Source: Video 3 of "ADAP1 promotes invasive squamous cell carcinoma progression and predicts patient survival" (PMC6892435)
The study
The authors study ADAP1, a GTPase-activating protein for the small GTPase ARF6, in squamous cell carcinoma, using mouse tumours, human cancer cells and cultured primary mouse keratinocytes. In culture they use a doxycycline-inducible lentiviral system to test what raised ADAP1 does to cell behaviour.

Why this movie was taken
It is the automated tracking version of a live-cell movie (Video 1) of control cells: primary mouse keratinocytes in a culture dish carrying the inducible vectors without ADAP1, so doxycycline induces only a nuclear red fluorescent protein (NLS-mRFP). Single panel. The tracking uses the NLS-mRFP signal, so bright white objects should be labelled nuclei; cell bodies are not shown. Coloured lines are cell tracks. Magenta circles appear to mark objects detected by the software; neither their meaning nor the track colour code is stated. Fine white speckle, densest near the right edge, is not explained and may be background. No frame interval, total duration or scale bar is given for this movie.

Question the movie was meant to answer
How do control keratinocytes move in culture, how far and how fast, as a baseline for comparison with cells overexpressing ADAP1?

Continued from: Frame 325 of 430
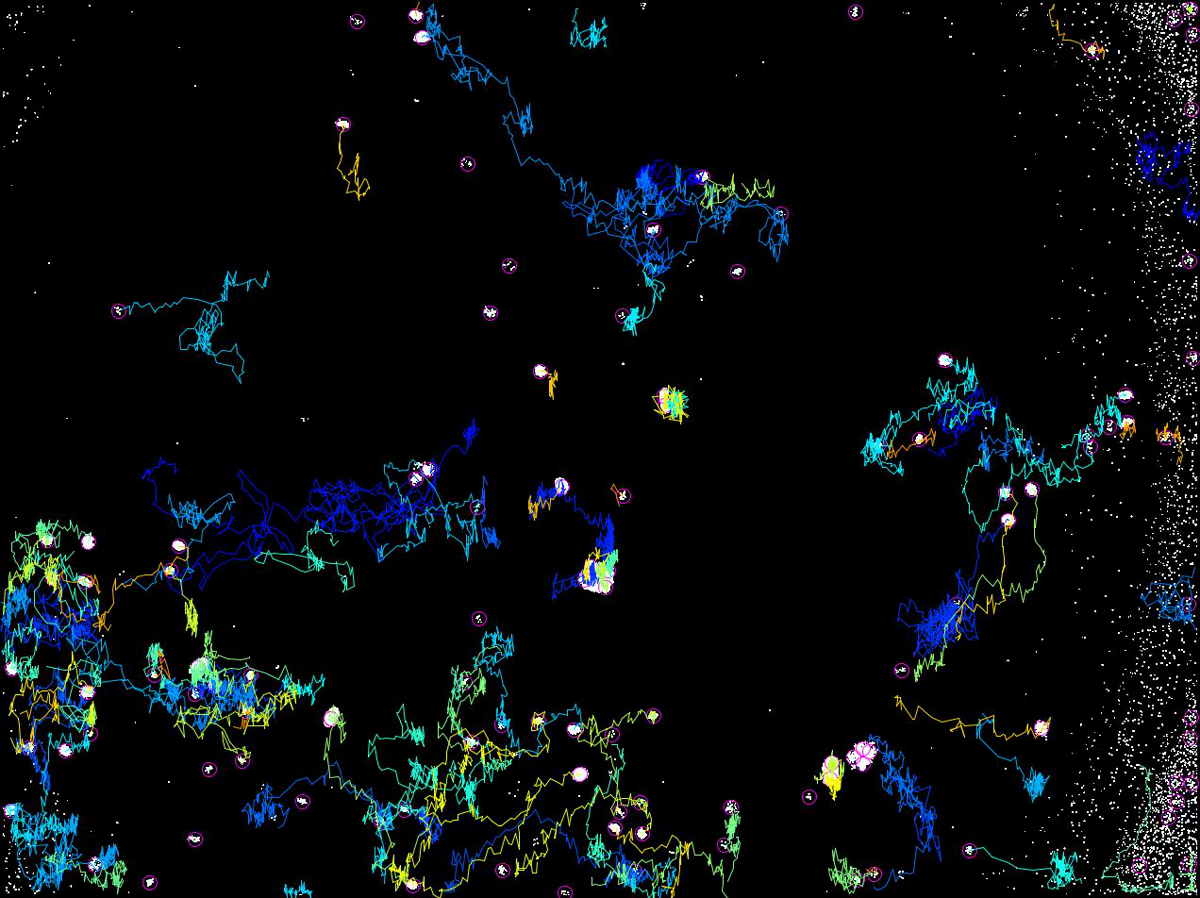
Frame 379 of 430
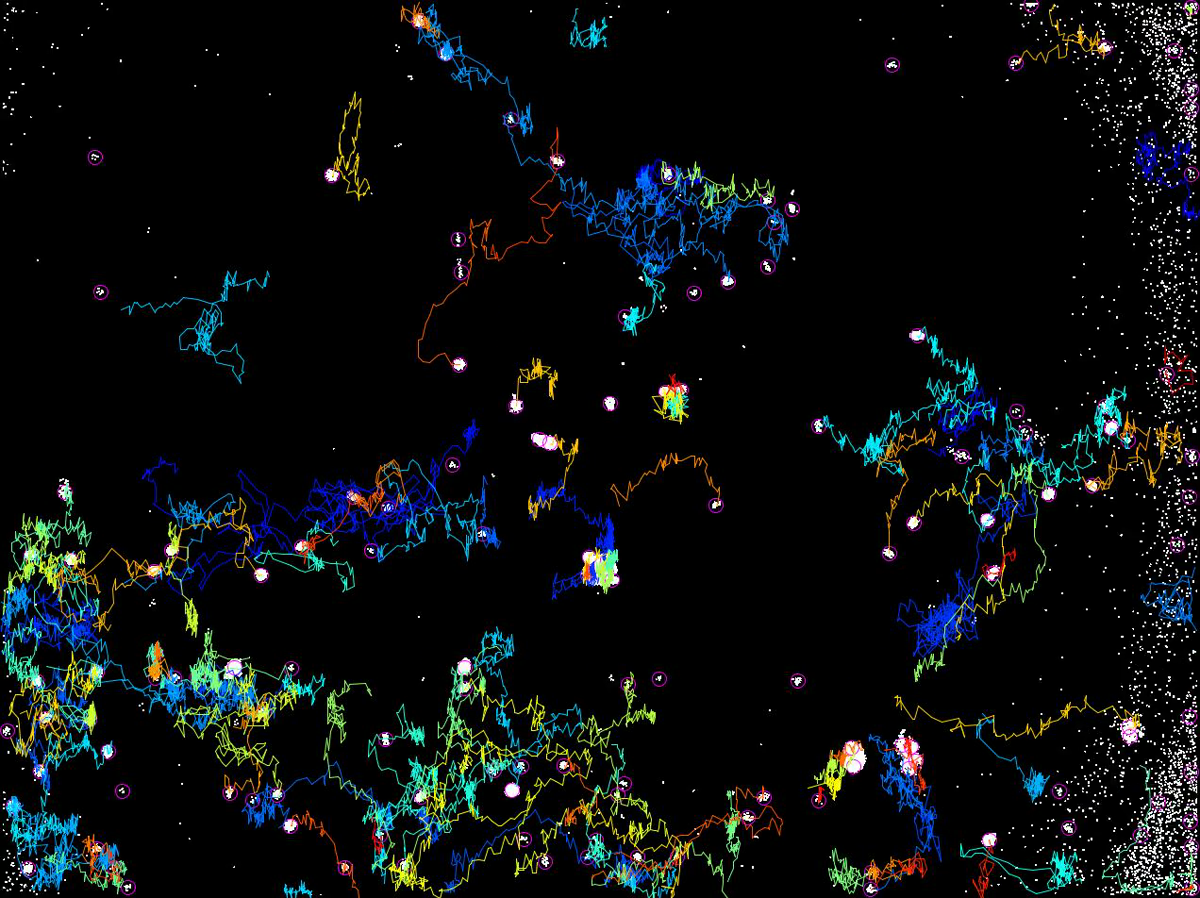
The control keratinocytes still alternate runs with reversals, and divisions now show both success and failure. At the lower right, the large, many-lobed nucleus beside the bright two-lobed one fills a rounded cell, then gives way to two faint, separated nuclei that brighten and draw back into one elongated cluster. Mitosis explains this: envelope breakdown frees NLS-mRFP into the cell, then the new nuclei re-import it. In the raw recording the two cells, still joined by a bridge, merge again within about two to three hours, so cytokinesis probably failed and left one larger multinucleate cell. The central giant cell's former partner moves up, and its nucleus becomes broad and two-lobed, but the cell stays spread without rounding, so this is not a division.

On the right, the side-by-side travellers' group loosens: one cell arcs left and others turn back, so their shared direction did not last. In the upper centre, a rounded cell divides at the start of the interval, and its daughters part: one makes a long downward run, and the other goes up and to the right. Sister cells thus polarise in opposite directions, as after the earlier divisions. The upper-left cell climbs, then retraces its path. Directed runs thus occur without added ADAP1, but reversals limit net spread.

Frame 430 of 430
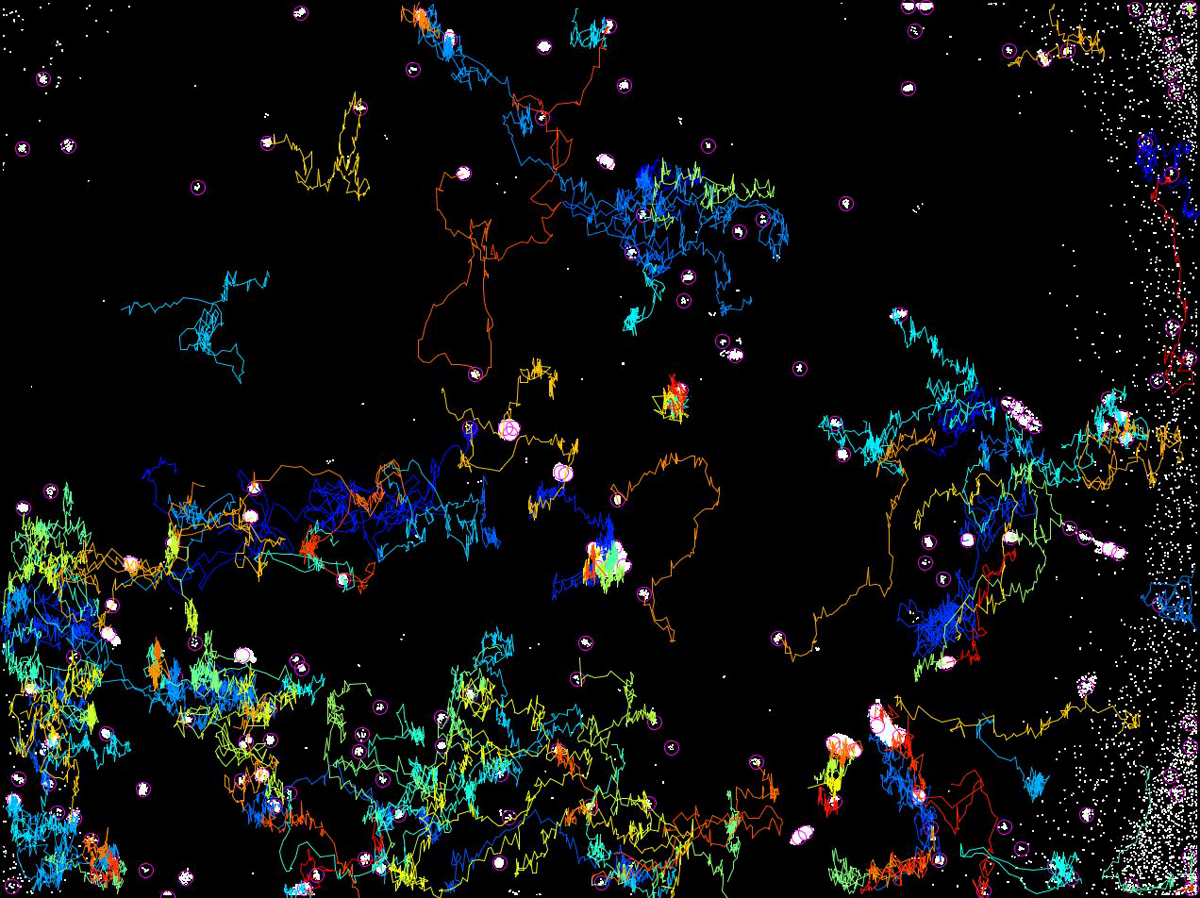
The control keratinocytes end the movie still alternating directed runs with turns. The upper-centre runner reverses and loops back up across its old route, while its sister continues to the top edge. On the right, one cell runs down and left before slowing, and another moves down to a spot occupied earlier, where it lingers. A bright, untracked cell leaves the lower-centre group and travels about 300 µm up toward the centre in about four hours, so the tracks still miss some persistent motion.

The central two-lobed nucleus shifts left as its cell crawls on a long trailing tail. Near the end the cell springs back about 100 µm within some 15 minutes and rounds into a ball filled with reporter, probably entering mitosis, but it has not divided when the movie stops. On the right, two grainy signals become strikingly elongated; in the raw recording they are clusters of nuclei or nuclear lobes inside very large, flat cells, one full of vacuoles. More faint detections appear, probably partly because reporter keeps accumulating.

Overall, these controls are motile without added ADAP1, but frequent repolarisation limits displacement. With the raw recording's 5-minute interval and scale, the detected nuclei typically shift about 25 µm in an hour but only about 50–60 µm in four. Broken tracks and untracked cells make these estimates approximate.

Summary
Keratinocytes probably crawl by protruding actin at the front, gripping matrix through integrins and contracting the rear. Here importin-delivered NLS-mRFP shows only their nuclei, and the raw recording of the same field (Video 1) shows that most cells are unlabelled. At frame 1 the labelled cells are sparse. By frame 109 most mill locally, with frequent reversals suggesting short-lived polarity, while a few run farther. Between frames 109 and 217, a cell leaves the upper group in bursts; it divides at the top edge by frame 271. Three cells on the right travel together by frame 325, then their group loosens. Late tracks (325–430) include long arcs and a run that loops back, so persistence varies among cells and over time. Labelled nuclei rise from about 13 to 45 through division, arrivals and accumulating reporter. Many single nuclei give way to pairs, and the raw recording confirms mitotic rounding and division; other cells fail to divide and become giant, and some die. Throughout, control cells are motile without added ADAP1, but turning limits their net spread.

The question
The movie answers largely, once the raw recording supplies 5 minutes per frame and a 1.70 mm field. Control keratinocytes move mainly by local, frequently reversing crawling, with occasional directed runs; frames 109, 217 and 325 show this best. Re-linking the detected nuclei gives a typical net shift of about 16 µm in 30 minutes, 25 µm in an hour and 50–60 µm in four hours, with net distance only about 0.4 of the path. Range varies widely: the upper runner covers about 300 µm from its group to the top edge (frames 109–271). The nearly fixed upper-centre signal is a round, unspread body with vacuole-like contents, so it should not count as a slow crawler. The ADAP1-overexpressing movie (Video 4), measured identically, gives roughly 60–80 µm in an hour and 140–215 µm in four, so these controls move about two to four times less. These are estimates from one field each: centroid jitter, broken tracks, untracked cells, mitotic rounding and recoil of stretched cells all distort them.

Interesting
1. Some cells enter mitosis but do not separate. The central one rounds (frames 86–100), re-spreads as one cell and then carries a lumpy, many-lobed nucleus; the lower-right one splits and merges again (frames 335–368). Slippage or failed cytokinesis could make them polyploid, and in epidermis G2/mitosis slippage accompanies squamous differentiation (PMC7370216). Confidence is high for failed division, moderate for polyploidy and low for differentiation. Test: image histone and membrane markers, measure DNA content, then stain for keratin 10, involucrin and senescence markers.

2. Cells retrace paths or reuse neighbours' routes, as on the left (frames 109–325). Migrating keratinocytes leave laminin-332 on their trails, although the assembled matrix can hold cells rather than speed them (PMC3341393). Confidence is low, since crowding and random reversals could produce overlap. Test: stain laminin-332 after tracking, compare path overlap with simulated random walks, and block laminin deposition or its integrins.

3. Pairs and small groups travel together, then loosen (frames 55–109 and 325–379), whereas sisters often leave each other in opposite directions after division (frames 13–25, 120–140 and 325–368). Transient cadherin contacts could couple polarity in the first case, and opposed re-spreading could set it in the second. Confidence is moderate for the movements but low for the mechanisms. Test: label E-cadherin and membranes, measure velocity correlation against separation for sisters and non-sisters, and lower calcium or block E-cadherin.

